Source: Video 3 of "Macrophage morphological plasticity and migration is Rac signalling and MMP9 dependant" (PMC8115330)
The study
The authors film macrophages in living zebrafish embryos, in the aorta-gonad-mesonephros (AGM), the trunk region between the dorsal aorta and the posterior cardinal vein. They measure cell shape and movement and test what Rac signalling and matrix metalloproteinases (MMPs, enzymes that degrade extracellular matrix) do in them.

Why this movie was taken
It compares a DMSO-treated embryo (top, "Control") with one soaked in SB-3CT, an inhibitor of MMP-2 and MMP-9 (bottom, "MMP inh"), from 25 hours post fertilisation (hpf). Both are Tg(mpeg1:mCherry), which labels macrophages, at 46 hpf, in lateral view with rostral to the left. Colour codes depth (z position), not different markers; which colour is which depth is not stated. DA = dorsal aorta, PCV = posterior cardinal vein; a grey line is drawn between these labels. Confocal stacks (1 µm z-steps) were taken every minute for about 60 min; the clock shows hours:minutes. Scale bar 30 µm (from the matching figure).

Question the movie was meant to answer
Does inhibiting MMP-2 and MMP-9 affect the shape, movement or depth changes of macrophages, and if so how?

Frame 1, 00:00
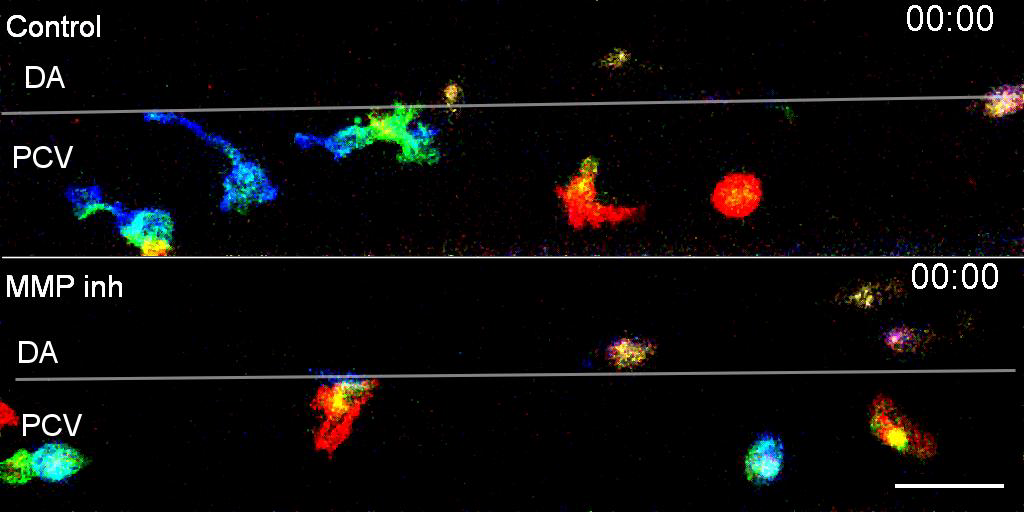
Macrophages patrol the AGM, a tight matrix-filled space between the dorsal aorta and the posterior cardinal vein where, in zebrafish, newly formed blood stem cells leave the aortic floor, a process that peaks around 48–52 hpf (PMC9977867). From other work, macrophages cross tissue in two broad, interchangeable ways: a mesenchymal mode, with protrusions, adhesion and matrix digestion, and an amoeboid mode that deforms the body to squeeze through gaps without proteolysis (PMC6167950). SB-3CT, present for about 21 hours here, tests whether MMP-2/9 activity supports the first mode.

At the start, several control macrophages look mesenchymal. One extends a thin process roughly 27 µm from its body up to the DA–PCV boundary, and its neighbour is branched and spans several depths, so it is probably threading through the tissue in three dimensions. Not all match: one control cell is a smooth sphere about 14 µm across, so rounding also occurs without inhibitor. In the treated embryo most macrophages are compact ovals without long processes, although one ragged, elongated cell reaches the boundary and also spans depths. The faint, speckled objects on the aortic side may be weak macrophages or autofluorescence.

This fits a loss of protrusions, but one time point with few cells cannot show speed, or whether round cells are migrating, resting or dividing.

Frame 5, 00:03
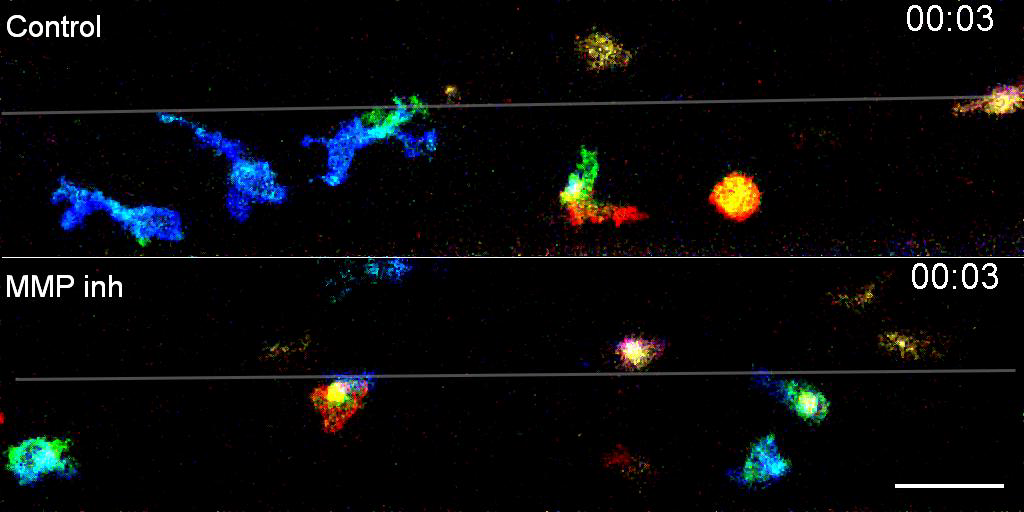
Loss of long processes does not stop macrophages from moving. In the inhibited embryo, one cell on the vein side barely shifts in the first minute, then sends a broad front to the DA–PCV boundary and pulls its body after it, covering about 25 µm in three minutes. This push-and-follow movement, with a short lobe instead of a branched process, resembles amoeboid migration, although speckled, varying signal blurs its outline. Its neighbour changes outline with little net travel, and the ragged cell at the boundary shortens in place, probably retracting its rear.

Control macrophages move their arms more than their bodies. The most rostral cell stretches and forks at its far end, the branched cell extends an arm toward the vein, and the long process reaching the boundary persists, as expected of adhesive, mesenchymal cells. The sphere stays put.

Most control cells shift along the depth code in the same direction, suggesting sample drift rather than coordinated migration in depth.

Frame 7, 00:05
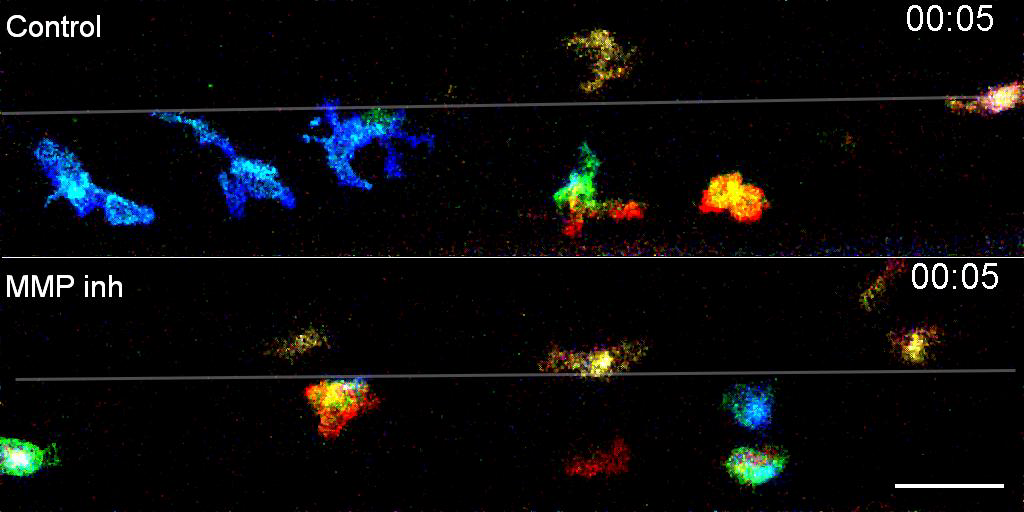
Both embryos now show macrophages moving by extending a front and then drawing the body after it. In the inhibited embryo, the caudal cell that had a short process at the DA–PCV boundary retracts it and becomes compact as its body advances about 15 µm rostrally in two minutes. Its depth code shifts opposite to that of the neighbour below, so simple sample drift cannot explain both. A third treated cell, beside the boundary on the aortic side, goes from compact to nearly 30 µm long, so SB-3CT does not abolish elongation.

In controls, the most rostral cell loses its fork, thickens its front and pulls its rear forward about 8 µm, while the long boundary process persists. The sphere becomes notched and lobed, suggesting the start of cytokinesis after mitotic rounding, though renewed protrusion or blebbing is possible.

The faint aortic-side objects that reshape minute by minute are probably weakly labelled macrophages, making autofluorescence less likely.

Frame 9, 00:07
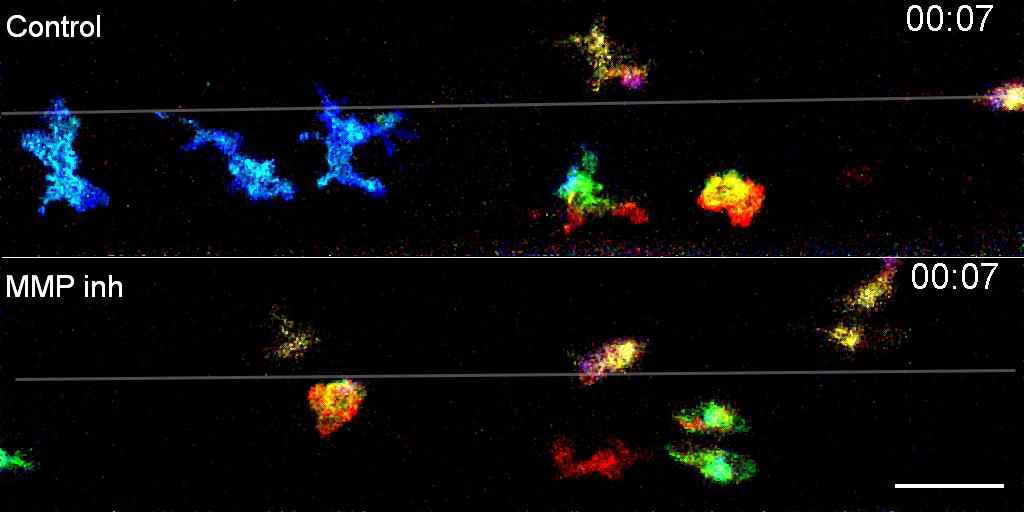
Treated macrophages keep up fast push-and-follow migration through three dimensions, so blocking MMP-2/9 has not stalled them here. One caudal vein-side cell sends a short process rostrally, then its body follows by about 10 µm within a minute. Its neighbour also advances about 11 µm in two minutes, and its depth code shifts until the two match; the stationary boundary cell shows no comparable shift, so this is probably real movement in depth. A dim aortic-side cell reaches rostrally and moves about 20 µm. The boundary cell rounds up, while another vein-side cell stretches to roughly 26 µm, so treated shapes are changeable.

In controls, the most rostral macrophage turns: it pushes its front to the DA–PCV boundary while withdrawing its caudal arm. The long boundary process thins as a side branch thickens, probably through adhesion and actin turnover.

The former sphere's notch shifts rather than deepening into a furrow, which weakens my cytokinesis suggestion and favours renewed protrusion or blebbing.

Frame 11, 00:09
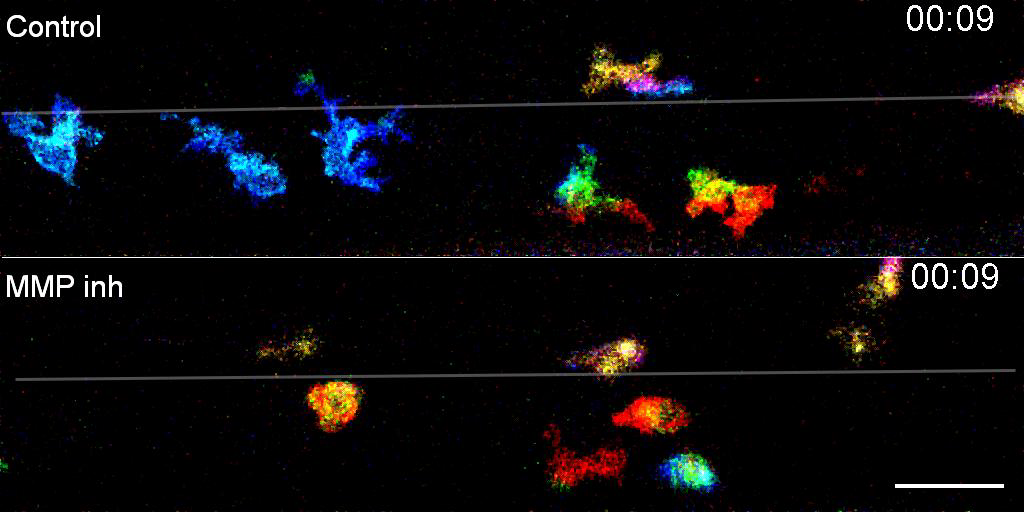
A control macrophage now looks likely to be dividing: the former sphere deepens its notch until two lobes of similar size, largely at different depths, are joined by a narrow neck, the whole spanning about 25 µm. This revives the cytokinesis reading that my last note weakened, though until the neck breaks, a cell stretching in two directions remains possible.

Other controls redirect protrusions. The most rostral cell withdraws its vein-side arms and extends rostrally along the boundary. The branched third cell pushes an arm across the boundary into the aortic side, ending at another depth, while the second cell's long boundary process fades to a faint tip as its side branch keeps its bulk. The aortic-side cell pushes a process about 13 µm caudally through several depths.

In the inhibited embryo, one of the paired macrophages travels about 17 µm rostrally, front first, while its depth code shifts one way. Its neighbour retracts its process, rounds and ends shifted the other way. Their divergence argues against sample drift and suggests independent movement in depth, without long branches, probably through existing gaps. The rounded boundary cell stays put, so roundness alone does not predict speed.

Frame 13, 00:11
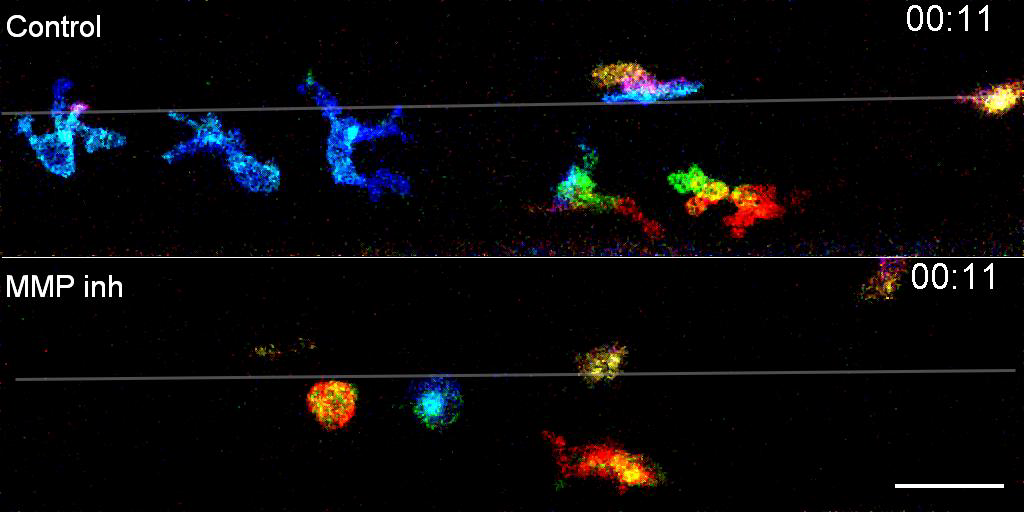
A treated macrophage makes the fastest run so far. It first pushes a broad front rostrally into another depth and draws its body forward about 17 µm, then apparently reappears near the boundary as a sphere another 40 µm or so ahead, a minute later. Its depth code continues the shift its front began, supporting one cell, though a different cell entering view is possible. That speed exceeds typical macrophage crawling, about 2 µm/min on the larval zebrafish heart (PMC7604347); since venous blood flows rostrally, flow may have pushed it, so it is weak evidence for amoeboid migration. It was probably not freely afloat for long, because embryonic venous blood moves at hundreds of micrometres per second (PMC6294260).

The other treated vein-side macrophage changes depth and meets the stretched vein-side cell just rostral to it, making one outline of about 32 µm: contact or overlap, not elongation. The aortic-side cell rounds up beside the boundary.

Control macrophages instead anchor and branch: the three rostral cells extend or fork arms while their bodies barely move. The suspected dividing cell's lobes draw apart to about 32 µm, but a thin bridge persists, so division remains unproven.

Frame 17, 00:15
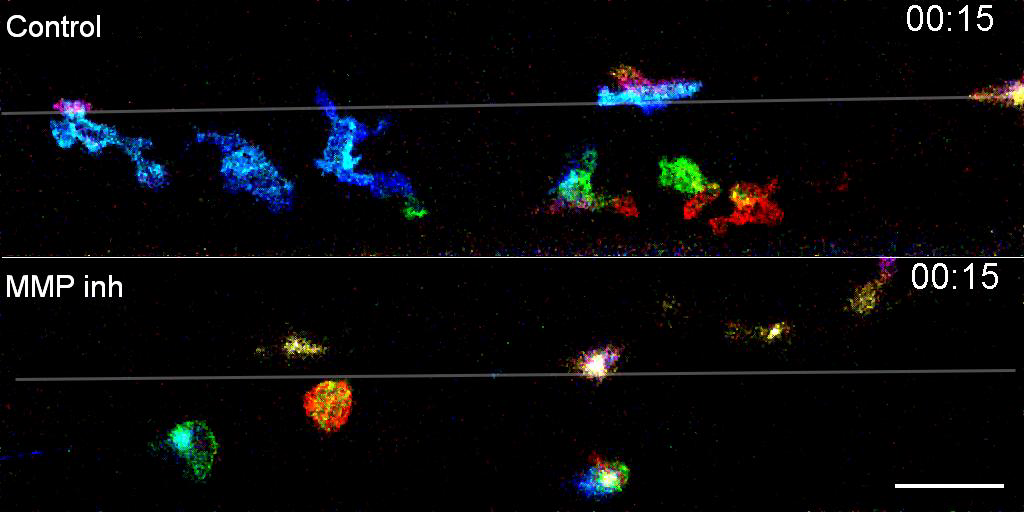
The fast treated macrophage runs and then brakes, as expected of a cell rolling or carried along the vein and catching on its wall. It travels about 60 µm rostrally in two minutes, passing the stationary round cell at another depth, then slows to roughly 4 µm/min. It is round before and after. In between it is a 45 µm streak with different depths along its length; this may be true stretching, but a cell moving while the stack was scanned would look the same. This fast phase should therefore not count as elongation or amoeboid crawling.

Farther from the boundary, the joined outline shrinks to a compact body about 15 µm long across several depths. At 00:13 a dim patch at one depth lies clear of a brighter body with other depths before a single outline returns, which favours two overlapping macrophages over one cell simply retracting.

Controls remodel arms instead: the most rostral cell pulls in aortic-side arms and pushes a bulb-tipped process about 12 µm caudally, while the third extends a tip into a new depth. The suspected dividing cell's bridge is barely traceable, so separation is likely but unproven.

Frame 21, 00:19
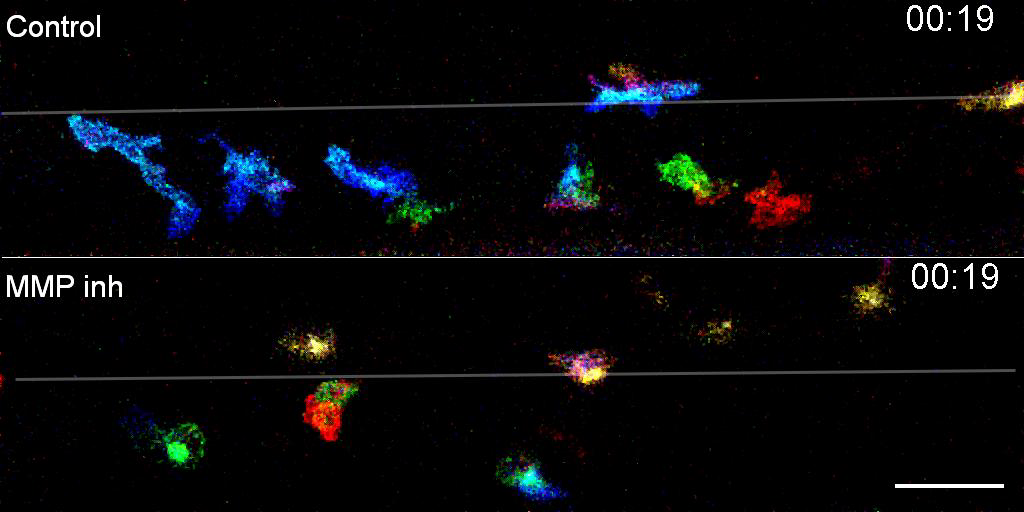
The bridge of the suspected dividing control macrophage disappears, probably the end of cytokinesis. Its two lobes withdraw their facing arms, and by 00:18 a gap separates two bodies of similar size at different depths. A strand too dim to detect could persist, and two overlapping cells parting is not excluded.

Other controls shift cytoplasm along arms. The most rostral cell drops its aortic-side cap and drives the opposite tip about 18 µm toward the vein, becoming about 44 µm long. The third withdraws its aortic-side arm by about 17 µm while its vein-side end thickens, as expected if contractile retraction follows protrusion.

In the inhibited embryo, the fast cell has stopped and stays round, so its run was episodic. The compact caudal vein-side outline advances about 20 µm rostrally without a long process. Its depth code swings one way by 00:18, then back within a minute, and a dim remnant at the first depth stays behind as the compact body moves on. Two overlapping macrophages, one fading while the other migrates, are therefore likelier than one cell climbing and returning. The formerly round boundary cell grows a short lobe at another depth, so rounding is reversible.

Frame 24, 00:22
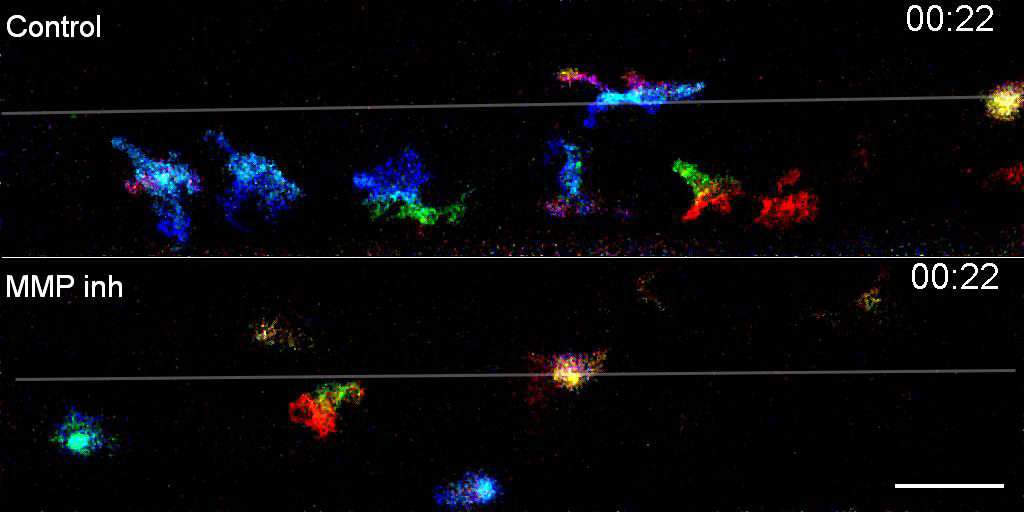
Treated macrophages resume travel without building long arms. In the inhibited embryo, the cell I called stopped had only paused: it pushes a faint lobe rostrally at another depth, then its body follows by about 28 µm in three minutes, accelerating and rounding again. This front-first order favours active crawling over passive carriage for this run. The caudal vein-side cell withdraws its lobe at one depth, then advances about 15 µm at another. The lobed boundary cell largely keeps its depths and position, so drift is unlikely.

Control macrophages mainly remodel. The most rostral cell retracts its boundary arm by about 13 µm and gathers cytoplasm centrally while its vein-side end holds, probably through actomyosin contraction against remaining adhesions. The aortic-side cell extends a thin process about 15 µm rostrally through several depths while its body stays put. The presumed daughters remain separate and reshape independently, supporting separation but not proving division.

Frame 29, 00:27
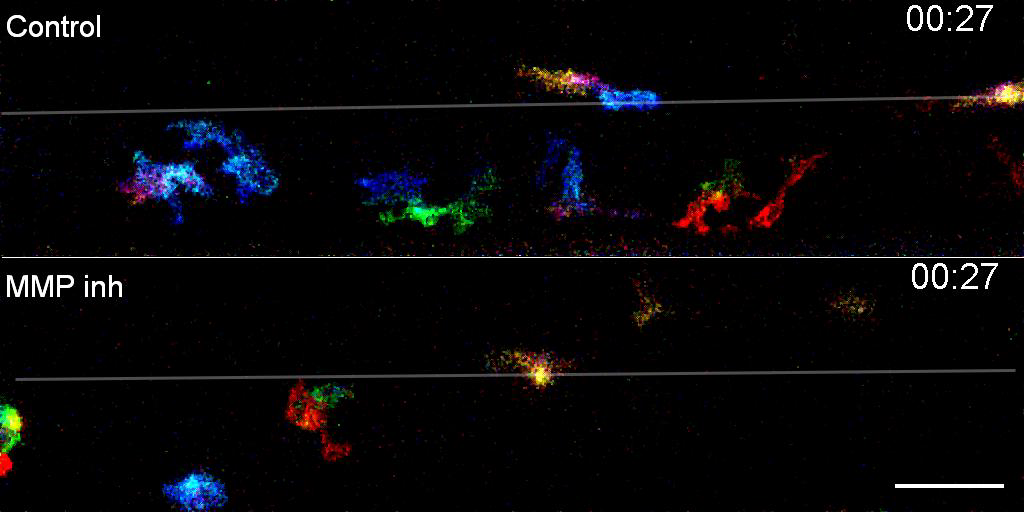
Treated macrophages keep travelling while control cells mostly redistribute cytoplasm among arms. In the inhibited embryo, the caudal vein-side cell moves about 75 µm rostrally in five minutes without long arms. It crawls at roughly 8–13 µm/min except for one jump of about 35 µm between 00:24 and 00:25, which suggests brief help from venous flow or slipping, again weak evidence for amoeboid crawling. The cell ahead leaves the field trailing a thin tail, probably a late-releasing rear. The lobed boundary cell drives a bulb-ended process some 12 µm toward the vein, so SB-3CT does not abolish protrusion.

In the control, the aortic-side macrophage withdraws its caudal arm by about 13 µm while its rostral process thickens at another depth, consistent with slow mesenchymal advance. The presumed daughters extend arms and appear rejoined by a thin strand at 00:26, then largely separate again: this could be renewed contact, or a persisting bridge, so my separation reading is less secure.

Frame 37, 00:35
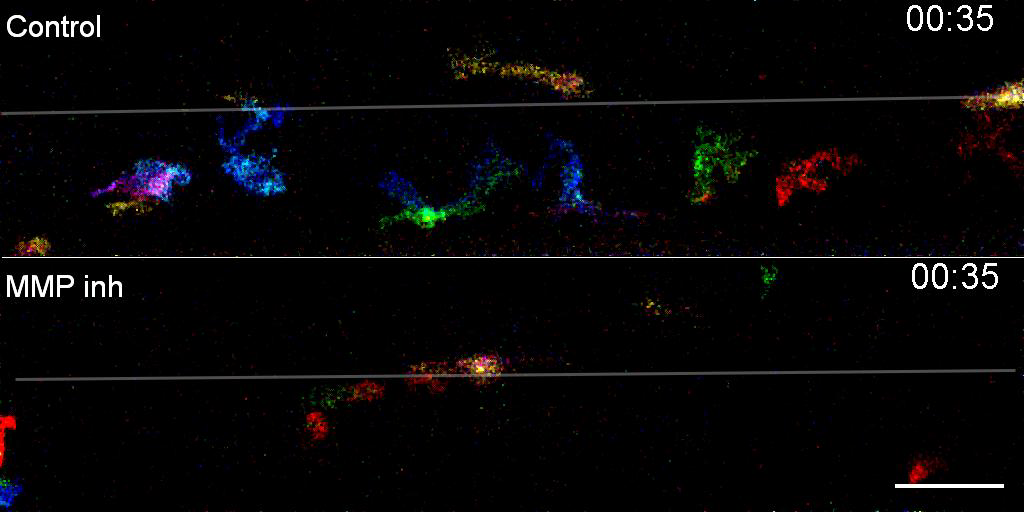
A control macrophage completes a mesenchymal step: the aortic-side cell extends its rostral arm about 18 µm while its caudal end, at another depth, withdraws almost equally. It therefore advances at roughly 2 µm/min, so controls do travel, only slowly. Of the two rostral bodies, now clearly apart, one redirects its arm across the DA–PCV boundary; the next two cells stay anchored.

The presumed daughters broadly rejoin from 00:28, then part by 00:34 at different depths. Material once beside the rostral body leaves with the caudal one, so my cytokinesis reading now looks weak; two overlapping or touching macrophages fit as well.

In the inhibited embryo, the compact vein-side cell reaches the rostral edge, covering about 19 µm in one minute, perhaps aided by flow. The lobed cell elongates toward the vein to about 30 µm by 00:33, so SB-3CT does not abolish long shapes, then thins. The aortic-side cell advances about 16 µm behind a rostral process. A faint chain then joins the two along the boundary, but part of it had appeared by 00:29 as a separate dim piece near the aortic-side cell, so a third object may lie between them and contact is uncertain.

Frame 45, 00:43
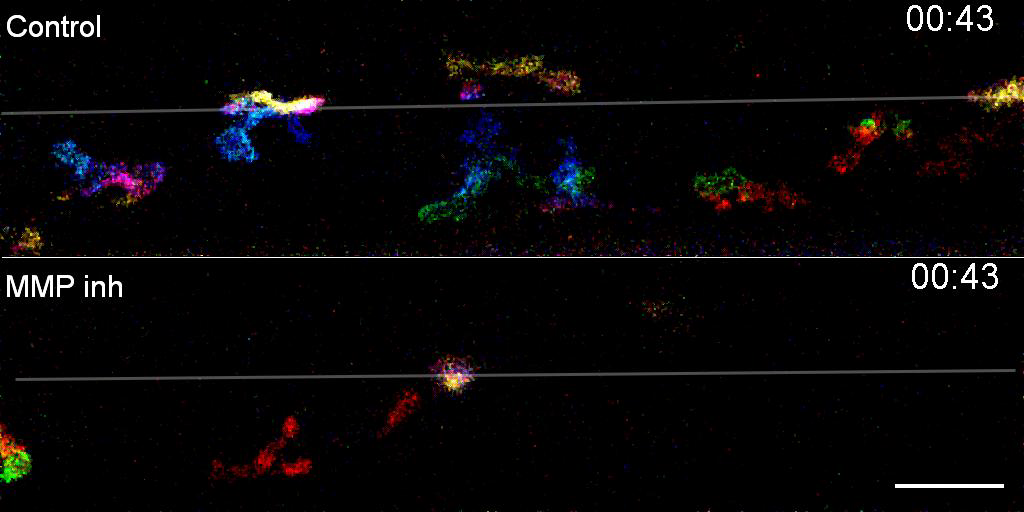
A treated macrophage now switches to a slow, branched shape, so SB-3CT does not lock cells into the compact, amoeboid-like form. The lobed vein-side cell gathers its processes into one broad body by 00:39, then extends a rostral arm and by 00:43 has three arms spanning about 27 µm. It shifts only about 2 µm/min, close to control speeds. The faint chain breaks by 00:38, leaving a separate strand that grows to about 16 µm, a left-behind fragment or, more likely as it grows, another macrophage. The aortic-side cell at the boundary rounds and drifts about 8 µm rostrally.

In the control, the second macrophage extends its boundary arm about 14 µm caudally at another depth, mostly after 00:39, as its body pulls about 9 µm toward it: probably adhesion at the tip followed by contraction, though an overlapping cell is possible. The third draws in its rostral arm and, from about 00:41, sends a new one toward the boundary, where a patch of signal at another depth begins to fill the gap to the aortic-side cell. The presumed daughters diverge, the caudal one moving toward the boundary; this supports two cells but not their common origin.

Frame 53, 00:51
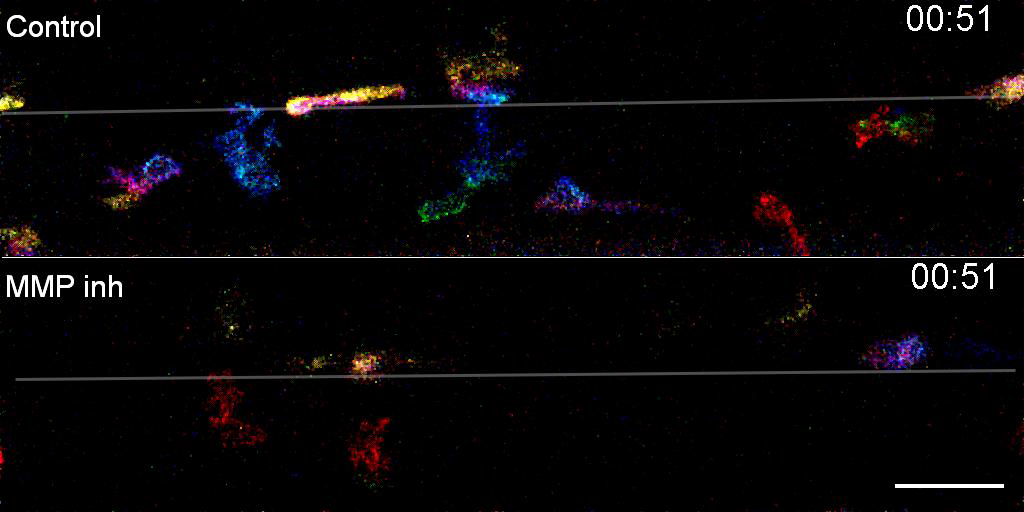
Macrophages in both embryos separate from or meet neighbours, so outlines can mislead. In the control, the second macrophage's boundary "arm" thins to a bridge, detaches by 00:50, and becomes its own 32 µm rod. Its tip advances about 22 µm caudally while its thicker end hardly moves, as in protrusion-led elongation; this favours the overlapping cell I allowed for last time. The third macrophage's arm crosses the boundary by 00:45 and joins the aortic-side cell in one outline about 50 µm tall, its depth code running smoothly from one end to the other: either close contact or a cell spanning most of the imaged depth. The cell caudal to it re-extends a thin caudal process, while the aortic-side cell withdraws its caudal arm.

In the inhibited embryo, the branched cell resolves into two outlines, one reaching the boundary, the other merging with the strand and compacting. Overlapping cells now seem likely, weakening my shape-switch reading. The aortic-side cell advances about 24 µm rostrally along the boundary, with a faint lobe ahead and a thin tail behind.

A row of bright objects on the aortic side at 00:44, gone by 00:45, was probably flowing or rolling cells caught at successive depths, not migration.

